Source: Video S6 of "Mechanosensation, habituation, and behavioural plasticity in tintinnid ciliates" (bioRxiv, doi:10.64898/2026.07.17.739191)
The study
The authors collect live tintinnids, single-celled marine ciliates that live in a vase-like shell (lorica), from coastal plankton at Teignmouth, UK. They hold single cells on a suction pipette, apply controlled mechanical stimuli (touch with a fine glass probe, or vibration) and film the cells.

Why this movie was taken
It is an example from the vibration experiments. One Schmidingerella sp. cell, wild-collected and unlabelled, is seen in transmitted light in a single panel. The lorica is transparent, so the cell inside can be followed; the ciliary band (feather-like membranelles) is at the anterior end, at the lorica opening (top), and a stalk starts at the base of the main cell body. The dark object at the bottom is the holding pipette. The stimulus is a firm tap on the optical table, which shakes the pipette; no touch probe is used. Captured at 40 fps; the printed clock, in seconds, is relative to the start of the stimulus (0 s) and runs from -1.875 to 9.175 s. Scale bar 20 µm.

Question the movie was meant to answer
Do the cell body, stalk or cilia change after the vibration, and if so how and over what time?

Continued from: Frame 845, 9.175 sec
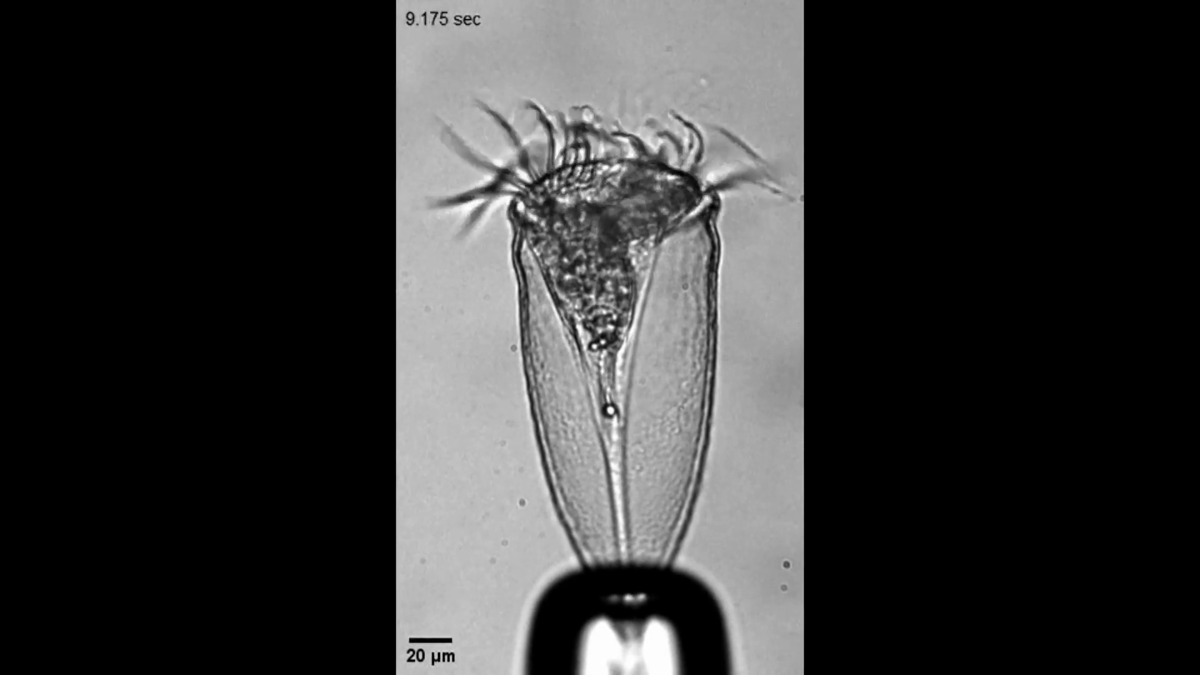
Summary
*Schmidingerella* anchors its body to the lorica by a contractile stalk and beats a crown of membranelles at the open mouth. Before the tap the cell was extended and its crown beating. The beat sometimes looked slow or frozen, most likely because it is close to the 40 fps frame rate. Between -0.025 and 0.025 s the cell withdrew completely. The oral rim dropped by nearly 60 µm, averaging at least 1.1 mm/s. The granular cone's end came to lie about 52 µm from the pipette instead of 109 µm, with the upper stalk crumpled beneath it. The lower stalk became short and broad, and the membranelles lay folded over the oral end.

The cell held this state until about 0.6 s, then re-extended at about 10 µm/s as the stalk lengthened and thinned. The crown loosened near 4 s, cleared the rim by 4.25 s, and unfolded flank by flank until about 8 s. Beating returned from about 6.8-7.0 s and involved the whole crown by about 7.5 s. Fast contraction with slow recovery suggests a triggered contractile system followed by relaxation. A contractile myoneme in the stalk and posterior cell is known in *S. meunieri* (PMC7384128). Calcium control, as in *Vorticella* (PMC6189993), is plausible but unseen here.

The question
Yes: all three parts change after the vibration. The movie answers clearly for the stalk and whole-cell withdrawal, and partly for the body and cilia. The visible stalk shortens by about half within 50 ms (cone end to pipette, 109 to 52 µm; positions sharpest from 0.275 s) and is about 95% re-extended by 8.225 s. The body is pulled down largely intact; creases and tilting suggest some deformation, but smear and tilt limit measurement. The membranelles fold inward by 0.025 s, appear arrested while folded, re-emerge by 4.25 s and beat again from about 7 s. The apparent 0.2 s cycle is almost certainly a beat near 35 Hz undersampled, so this movie cannot show changes of beat rate or direction around the tap. One cell and one tap cannot establish reliability, although a *Stenosemella* cell in the study's other vibration movie also withdrew, with its cilia visible again only between about 8 and 11 s.

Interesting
1. Recovery is staggered: the stalk starts first, the crown unfolds while the stalk is still lengthening, and beating spreads around the ring as unfolding ends. The order is clear in this cell. It could reflect different calcium thresholds, or simply lack of room to unfold inside the lorica. Calcium imaging, and cells with the lorica opened or removed, could separate these.

2. The refractile bead works as a strain marker if it is fixed to the stalk. The parts above and below it both shorten by about half (33 to 17 µm and 76 to 35 µm), but the upper part begins to recover first. The stalk becomes broad and ridged without evident coiling, which suggests shortening along its length, unlike *Vorticella*'s coil; I am moderately sure. High-speed imaging could show the shape change, electron microscopy and centrin or spasmin labelling the filaments.

3. Before the tap the crown drifted slowly or looked frozen, whereas after recovery it cycled steadily at an apparent 4.5-5 Hz. If both are aliases, the beat was nearer 40 Hz before and about 35 or 45 Hz after, so the cell may have changed its beat rate. Confidence is low. Recordings above 200 fps, with randomly timed taps and sham controls, would test it.

